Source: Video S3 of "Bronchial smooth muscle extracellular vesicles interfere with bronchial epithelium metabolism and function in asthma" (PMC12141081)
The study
The authors purify small extracellular vesicles (EVs) from the culture medium of human bronchial smooth muscle cells, from severe asthmatic or non-asthmatic donors, add them to cultured primary human bronchial epithelium from non-asthmatic donors, and test metabolism, ciliary function and response to rhinovirus.

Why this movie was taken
It illustrates the ciliary beating measurement about 6 h after EVs were added; here the EVs are from asthmatic muscle cells. Companion movies show no EVs and non-asthmatic EVs. Single greyscale panel, transmitted light with a 40X phase objective, 37°C; no fluorescent marker is described for this assay. The methods state 2 s at 1000 images/s (2001 images) on a 100x100 pixel zone, analysed by Fourier transform. This file is 128x128 pixels and only about 401 frames are distinct, so its effective frame interval is uncertain. No scale bar or clock.

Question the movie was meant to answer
How do the cilia of this epithelium beat, and at what frequency, after exposure to asthmatic EVs?

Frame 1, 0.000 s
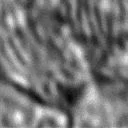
This is a small patch of differentiated human bronchial epithelium, probably seen from its apical surface, where multiciliated cells sit among mucus-secreting and other non-ciliated cells. In such epithelium, a multiciliated cell typically carries a few hundred motile cilia, each anchored by a basal body. Axonemal dynein arms burn ATP to slide neighbouring microtubule doublets, and the axoneme's linkages turn that sliding into bending: a stiff effective stroke and a curled recovery stroke, usually several to about 20 times a second at 37°C. Coordinated beating moves mucus, and its rate depends on ATP supply, calcium and cyclic nucleotides. Vesicles from asthmatic muscle could therefore alter it through metabolism or signalling; this movie samples the beat about 6 h after their addition.

In this instant, fine, roughly parallel streaks in the upper part of the field probably represent cilia or small bundles of them, slanting with a shared local orientation that suggests aligned neighbours. Below, dark seams meeting at a wedge look like cell borders, and the smoother, granular areas they bound may be non-ciliated cells or cell bodies at another focal depth. Phase contrast alone cannot settle their identity. One frame shows arrangement, not motion, so whether these cilia are beating, and how fast, remains open.

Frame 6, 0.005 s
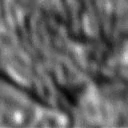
The cilia are moving: their axonemes are changing position or bend, most likely because dynein-driven sliding is powering a beat. The fine streaks over the upper and central patch have rearranged, with the slanting pair at the left merging and fading while new thin streaks appear just above the dark seam. The rounded bright structures in the cells below it stay put, so a stage shift or focus change is unlikely.

The tuft is not the only active place. The steeper shafts beyond the dark gap, toward the upper right, have also rearranged, and the surface of the cell to the right of the wedge has a new texture. Neighbouring cells may therefore carry cilia too, and a still outline beneath does not show that a cell is non-ciliated.

The dark wedge has also changed outline and the seam's left end has shifted. Both are therefore probably partly the edge of a ciliary tuft, with cilia sweeping across it, rather than purely fixed cell borders.

Individual cilia cannot be followed across this step, so stroke direction and effective versus recovery phase are unresolved. No cycle has closed and the frame interval is uncertain, so frequency and any vesicle effect stay open.

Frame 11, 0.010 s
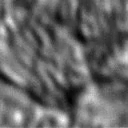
The cilia keep sweeping, and neighbours in the central tuft now lie in a more shared posture, as expected if adjacent axonemes pass through similar beat phases, probably coupled through the surrounding fluid. Short, jumbled streaks have given way to longer oblique ones. Along the tuft's right margin, separate pieces now form a nearly continuous curved band, and the dark gap above it has shrunk to a compact spot. Probably several shafts have swung into that gap, or bent into the focal plane; a single optical plane cannot separate these, nor effective from recovery stroke.

The rounded structures in the cells below remain in place, so the motion is ciliary. The dark seam beside them is now interrupted and the wedge reshaped, supporting cilia sweeping over that edge.

The abrupt rearrangement need not mean a sudden stroke: the shafts move so far between the images compared here that intermediate positions are missing. No cycle has closed, so frequency and any vesicle effect stay open.

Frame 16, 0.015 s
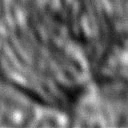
The cilia go through two successive posture changes in this interval, so their dynein-driven bending is continuing. Shafts along the tuft's right margin first spread into a broad, diffuse band, then gather into a narrower, smoothly curved one, with small dark pockets opening behind it. Neighbouring axonemes are probably bending together there. The gap above the band, nearly closed before, has reopened. Cilia seem to have moved out of it, a local reversal that fits oscillation but is not a measured cycle.

On the left flank, shafts now lie parallel while central ones have faded, so different parts of the tuft may be at different beat phases or focal depths. The seam below is continuous again and the wedge persists, suggesting a lasting gap or border that cilia intermittently cross. The cells beneath stay in place.

Both rearrangements are large, so each step covers a substantial part of a stroke. The interval is roughly long enough for one repeat, but a single possible recurrence gives no frequency, and any vesicle effect remains unresolved.

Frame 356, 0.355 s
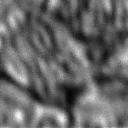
The ciliated patch is still beating over the same cells, with no sign of stalling, detachment or reorientation. Shafts keep their oblique slant. Fine paired striations in the central tuft match a posture seen about 16 ms earlier on the labelled clock, and they are one position in a repeating stroke. The margin band, dark wedge and rounded bodies beneath hold their places, as expected if basal bodies stay anchored and only the axonemes bend. Sustained beating implies that dynein still has enough ATP, though not that its supply is unaffected by the vesicles.

The field holds more than one rhythm. On the labelled clock, the tuft cycles at about 64-69 Hz, while the steep shafts beyond the dark gap and the surfaces of the cells below cycle at about 95-102 Hz. Cilia on one cell are known to share a frequency (PMC5799192), so these are probably separate ciliated cells.

Both rates are several times those of human bronchial cilia elsewhere (about 11-18 Hz; PMC8469815, PMC5799192). The labels therefore probably compress real time, and no absolute frequency or vesicle effect follows.

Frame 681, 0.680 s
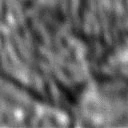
The tuft is still beating over the same cells, with no lasting change in extent, orientation or range of motion. Two thin shafts now cross the gap between the lower seam and the wedge. They leave and return within one beat, so the wedge's sharper V marks a stroke position rather than tissue remodelling. Their return strengthens the view that cilia periodically sweep this gap. The shafts keep their oblique slant and the rounded bodies below hold their arrangement, consistent with anchored basal bodies and axonemes flexing above them.

The crossing posture recurs after about 16 ms of labelled time. Since the previous time point the tuft has cycled at about 66-72 labelled Hz and the neighbouring patches at about 94-102, so both rhythms are sustained, with no sign that dynein is running short of ATP. A beat takes 14-15 images. If the images were really taken at about 200 per second, the tuft would beat near 14 Hz and its neighbours near 20 Hz, both plausible for human airway cilia. That rate is inferred from physiology, not shown by the file, and any vesicle effect remains untested here.

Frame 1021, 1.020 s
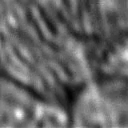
The epithelium is still beating in the same steady state: ciliary shafts keep their oblique slant, and there is no visible loss of active area or range of motion. The tuft now has crisp parallel shafts in its upper part, and the two that crossed the gap beside the wedge are gone, but both are passing stroke positions. Shafts enter and leave that gap within a single cycle, while the wedge's borders and the bright bodies in the lower-left cells persist. Anchored basal bodies with repeated dynein-driven bending above them would explain this.

The cell to the right of the wedge changes texture at its own rate, about 93 labelled Hz, against 63-68 for the tuft. It is therefore unlikely to be tugged or swept mainly by the tuft's cilia. It probably bears cilia of its own, or lies under those of another cell.

Tuft postures recur most closely after 12-16 ms of labelled time, with no stall. If about 200 images were taken per second, that would be roughly 14 Hz for the tuft. Beating persists, but its absolute frequency and any vesicle effect remain unresolved.

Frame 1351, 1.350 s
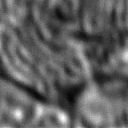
The patch is still beating in the same steady state, but its left flank and right margin do not keep a common time. Over the last few beats both change posture at nearly the same rate, about 69-70 labelled Hz, and at moments the long parallel flank shafts coincide with a pushed-out margin. Over many beats their relative timing slips, so such coincidences are not a shared stroke. Within the margin and the adjoining central shafts, by contrast, timing stays locked, as expected of cilia on one cell or tightly coupled by fluid. The tuft may therefore be two neighbouring cells with similar but independent rhythms.

Many flank shafts shorten towards compact bright spots and lengthen again. Cilia probably tip partly out of the focal plane during each beat, so the spots would be foreshortened shafts rather than lost cilia.

The wedge and lower-left bodies persist, so the tissue has not reorganised, and dynein activity is evidently sustained, with no slowing since 0.680 s. Sampling is too sparse to separate effective from recovery strokes, and true frequency and any vesicle effect remain unresolved.

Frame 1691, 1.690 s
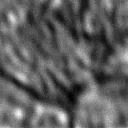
The epithelium is still in the same beating state, with no loss of active cilia, change of slant or reduced sweep. The parallel shafts that now reach toward the wedge, narrowing the dark gap, are a recurring stroke position rather than a rearrangement. The seam and the bright bodies in the lower-left cells hold their arrangement, as expected if basal bodies stay anchored while axonemes flex.

The flank and margin pair up differently from beat to beat. With the margin pushed out, left-flank cilia can be either diffuse or long and parallel; when it draws back, they again include short bright spots. Such variable pairing is what two loosely related rhythms produce. A metachronal wave would hold one region at a steady lag behind the other, which is not seen between flank and margin, although waves within each part remain possible.

A similar gap posture recurs after about 12-16 ms of labelled time, and the tuft has cycled at about 67-68 labelled Hz since the last time point, so it has not sped up. The neighbouring patches stay faster, at about 95-100. Dynein activity is sustained; true frequency and any vesicle effect remain unresolved.

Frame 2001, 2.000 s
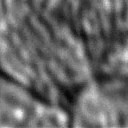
The cilia are still beating at the end of the recording, over the same anchored cells and with the same slant and reach, so dynein-driven bending was sustained throughout. A shaft now spans the gap from the tuft to the lower-left cell, and the right margin has gathered into a smooth curved band. Both are recurring stroke positions. Over the last beat the crossing shaft withdrew while the margin became irregular, then both returned.

The left flank also partly regained its earlier pattern, but one cycle says little about shared timing. Over the whole recording the flank completed about 136 cycles and the margin about 130, their phases slipping past each other. Flank and margin therefore lack a fixed metachronal offset, and probably belong to different cells or weakly coupled parts of one.

The tuft's labelled rate, 64-69 Hz, is the same early and late, and the neighbouring patches stay near 90-100. Such rates are implausible for human airway cilia, so the clock needs checking against the original recording; about 200 images per second would give roughly 13-14 Hz. The movie shows active, persistent beating after asthmatic EVs; whether they altered it needs the other conditions and replicate cultures.

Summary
Multiciliated bronchial cells move mucus by beating cilia anchored in the apical surface. Dynein, powered by ATP, slides axonemal doublets, and structural restraints convert that sliding into bending. Here the tuft changed posture from the first interval (0.000-0.010 s) and was still doing so at 2.000 s. Its motion stayed at nearly the same strength throughout, with no pause, so beating was sustained and dynein had enough ATP to keep working.

Shafts kept their oblique slant while their arrangement changed. Cilia entered and left the gap beside the dark wedge on every few images, as at 0.680 and 2.000 s, and the right margin shifted between broken and smoothly curved outlines. The wedge and the rounded bodies below persisted, as expected if anchored cilia flex over stable cells.

The tuft was not the only active area. Steep shafts beyond the dark gap and the surfaces of the cells below it fluctuated faster than the tuft. Cilia on one cell beat at a common frequency in other bronchial cultures (PMC5799192), so several ciliated cells with separate rhythms probably share this field. Stroke phases could not be separated.

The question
This movie answers it partly. Cilia were actively and persistently beating about 6 h after asthmatic EVs, and they did so rhythmically. On the labelled clock the tuft cycled at 64-70 Hz, about 14-15 images per beat, from start to end; neighbouring patches cycled at about 85-102 Hz.

Those values cannot be real for airway cilia (about 11-18 Hz in human bronchial cells elsewhere; PMC8469815, PMC5799192). The images compared are all distinct, so the mismatch lies in the clock, not in repeated images. If about 200 rather than 1000 images were taken per second, the tuft would beat at 13-14 Hz and its neighbours at 17-20 Hz. That conversion is a guess, made from every fourth image, so faster alternatives are not strictly excluded. The authors' legend for the assay reports 14.57 ± 0.73 Hz after asthmatic EVs and 11.31 ± 1.45 Hz after non-asthmatic EVs.

One field cannot show that difference. The two companion movies also beat continuously: one at about 60-82 labelled Hz, overlapping this tuft, and the other with patches near 70 and 106. The spread between patches is as large as the reported effect. Whether asthmatic EVs changed beating requires the averaged measurements and replicate donors.

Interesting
1. Neighbouring patches beat at clearly different rates, in a ratio of about 1.4. If EVs act on each cell separately, for example through uptake, faster and slower cells could coexist. The companion movies also contain several rates, so this is probably ordinary variation between cells. Confidence is high for the difference and low for any EV cause. Test by labelling EVs and comparing each cell's uptake with its frequency.

2. Within the tuft, the left flank and right margin beat at slightly different rates (about 68 and 66 labelled Hz) and slip past each other, while each keeps time with the shafts beside it. They may be two ciliated cells without a visible border, so a lasting metachronal wave across the whole tuft is unlikely. Confidence is moderate. Test with membrane labelling and phase maps of the original recording.

3. Shafts beyond the dark gap run steeper than those of the tuft, by about 20-35 degrees. Those cells may differ in ciliary polarity, which could weaken mucus transport even at normal frequency. Confidence is good for the slant and low for polarity. Test with basal-foot staining and bead tracking.

The rounded bodies below also shift slowly during the first second and then settle. The upper field shows a similar slow shift, so this is probably stage or tissue settling rather than tugging by beating cilia.

